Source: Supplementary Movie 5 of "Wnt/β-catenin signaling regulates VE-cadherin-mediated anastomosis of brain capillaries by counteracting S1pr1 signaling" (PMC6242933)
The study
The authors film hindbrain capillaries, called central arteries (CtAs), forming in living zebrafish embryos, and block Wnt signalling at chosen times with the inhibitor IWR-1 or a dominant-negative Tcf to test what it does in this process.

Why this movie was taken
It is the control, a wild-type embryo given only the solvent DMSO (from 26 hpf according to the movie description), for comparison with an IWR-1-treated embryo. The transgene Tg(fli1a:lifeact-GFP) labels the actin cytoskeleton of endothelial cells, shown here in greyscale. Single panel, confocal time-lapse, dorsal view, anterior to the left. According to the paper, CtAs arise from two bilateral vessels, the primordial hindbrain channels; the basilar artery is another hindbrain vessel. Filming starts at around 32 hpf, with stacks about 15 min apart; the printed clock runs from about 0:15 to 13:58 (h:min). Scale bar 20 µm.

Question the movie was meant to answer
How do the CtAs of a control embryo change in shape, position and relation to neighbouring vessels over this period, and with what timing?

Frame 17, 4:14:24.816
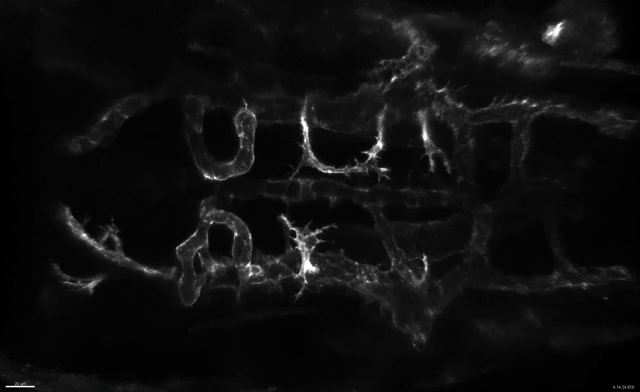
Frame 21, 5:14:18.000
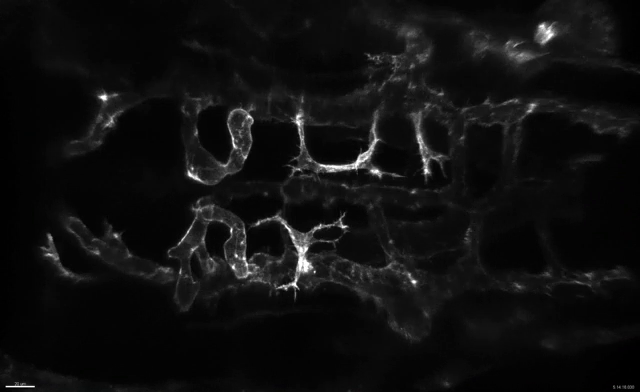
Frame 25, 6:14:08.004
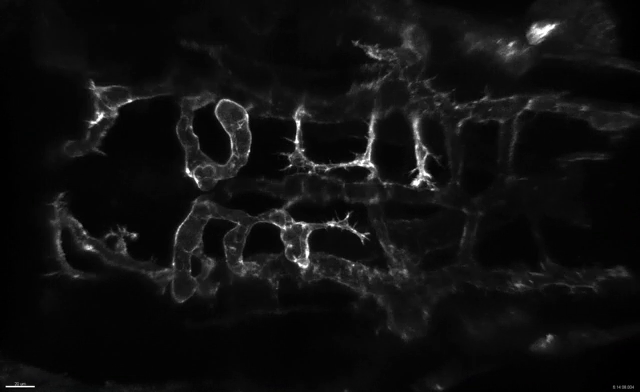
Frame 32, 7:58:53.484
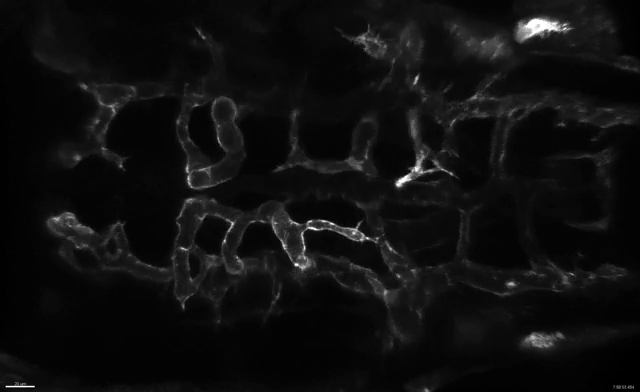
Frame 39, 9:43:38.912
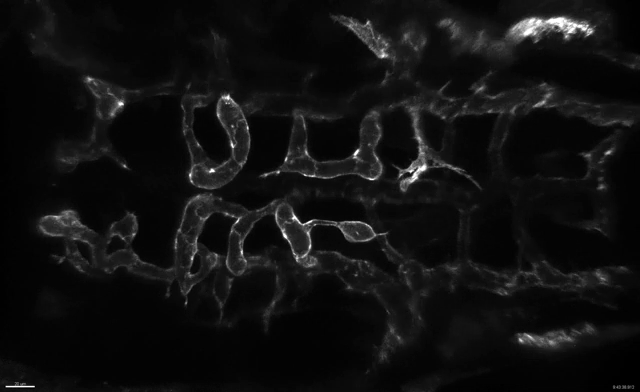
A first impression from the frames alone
CtA limbs end in smooth, rounded, sometimes spiked caps at the parent channel, as if their roots were closing or detaching. Seen: the first arch's posterior limb is a rounded bulb at the channel by frame 15. It carries a fine process there in frames 17-19 and an actin-rich, spiky tip in frames 37-52. The second arch's limbs end in round caps in frames 45-56 with only a faint narrow stalk toward the channel, and the opposite loop's base becomes a bulb with a thread running past the channel. Known: CtAs arise from the channels, so an open root would be expected if the channel remained their outlet or supply. Inference: the root may be pinching off and regaining tip-like behaviour, so supply or drainage switches to the midline vessel or to neighbours. The repeat on both sides makes a single odd vessel less likely, but limbs turning in depth could give the same look.

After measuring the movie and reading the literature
Rounded vessel ends do not show detaching roots
Four new brain capillary limbs in one fish embryo seem to end in round caps over their parent vein, but on three of them a dim stalk to that vein stays visible to the end, so the caps are more likely bends or swellings seen from above than detached roots.

What cannot be tested comes first: the file has no z-slices, side view or dye timing, so whether any of these roots has an open lumen is unknown.

Central arteries rise from two ventral channels, arch over and join neighbours or the midline basilar artery. The first reader saw four lumenised limb ends with smooth or spiked caps at the channel and proposed that the roots were closing.

The caps are there. The first arch's posterior limb gains a closed bulb in the frame in which its lumen opens (15), looks like a tube seen end-on at 22-34 and carries a spiky tip at about 37-52. Its rim is several times brighter than the area outside. Both second-arch limbs become domed from about frame 44-46, and the opposite loop forms a bulb with a thread.

Closing roots are not supported. On 3 of the 4 capped limbs a dim stalk to the channel stays visible to frame 56. Beside the first-arch cap a side vessel measures 24-31 grey levels at frames 34-56, above even the brightest channel band (19-23). On the second arch's anterior limb the stub shows no steady narrowing while the limb widens from about 14 to 20-24 pixels, so the dome appears largely because the limb inflates. The third stalk was judged by eye; the fourth root was not assessed. The channel also fades in the display, making roots look more absent.

Some measurements go the other way. The first-arch side vessel is not separable from the channel before about frame 28. The second-arch stub loses contrast at frame 56, and the dome edge shifts about 3 pixels medially between frames 50 and 56. Early withdrawal, or a blind lumen on a root that never opened, remains possible there.

Caps repeat, by eye, in 2 of 2 other control dorsal movies; Movie 11 has ring profiles that fit tubes turning in depth, and one Movie 9 limb keeps a channel-level side arm while growing beyond it. The IWR-1 movie has few lumenised limbs and no clear caps on its second-to-fourth arteries. The source figures show the same rounded ends, including this arch in Fig. 2e, and dextran fills such limbs in Fig. 2c, possibly from the far end.

I judge a bend or inflated shoulder above a still-attached root about 65% likely for most of the four caps. Pruning by detachment is described in other zebrafish vessels; separation was not seen here. The spiked caps that grow past the channel, 3 limbs in 2 embryos, are the only part worth another look.

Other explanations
1) Root pinching with supply switch (first reader). For: closed dome, narrow dim stub, late contrast fall and about 3 px medial shift on 1 limb. Against: stalks persist on 3 of 4 limbs to the end and no separation is seen. About 12% for at least one of the four.
2) Blind lumen on a root that never opened. For: narrow stub, sharp dome, wider limb. Against: the first-arch root looks tube-like with a flared mouth. About 20% as the main explanation, strongest for the second arch's anterior limb.
3) Depth or display loss: contributes to the look rather than competing. The channel falls from about 84 to 17 grey levels, and from 29 to 11 between frames 31 and 32 while the arch goes 70 to 55. It cannot make bright closed rims or spikes.
4) Noise or compression: excluded for the first-arch rim by repeated sharp profiles.

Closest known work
Nearest: PMC6242933 (source, opened): the same arch and rounded ends are in its figures, unremarked; what is left is only the reading of the caps. PMC4401649 (opened at passages): pruning in zebrafish subintestinal veins with round-ended lumen compartments, lumen collapse and detachment, also intersegmental vessels leaving the aorta after a new connection. Same: round-ended lumens, narrow bridging segments. Different: no lumen collapse or detachment is seen here, and no junction marker is available. PMC12293849 (opened at passages): wild-type CtAs are counted as PHBC-derived at 3 dpf (about 20 per larva); does not test whether roots stay open. PMC3419171 and PMC3795766 (listing only): pruning in midbrain and eye.

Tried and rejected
Duplicate, splice and saturation check: nothing explains the caps. Basilar artery brightness over time: window contaminated by CtAs late on, not used. Side-vessel contrast at frames 20-31: not clearly separable from the channel edge. Stub widths: noisy, support only 'no steady narrowing'. Lateral Movie 3 for a side view of roots: no lumenised CtA. Searches 19, 26, 27, 34, 35 and 39 were largely off-topic, so absence from print is not established.

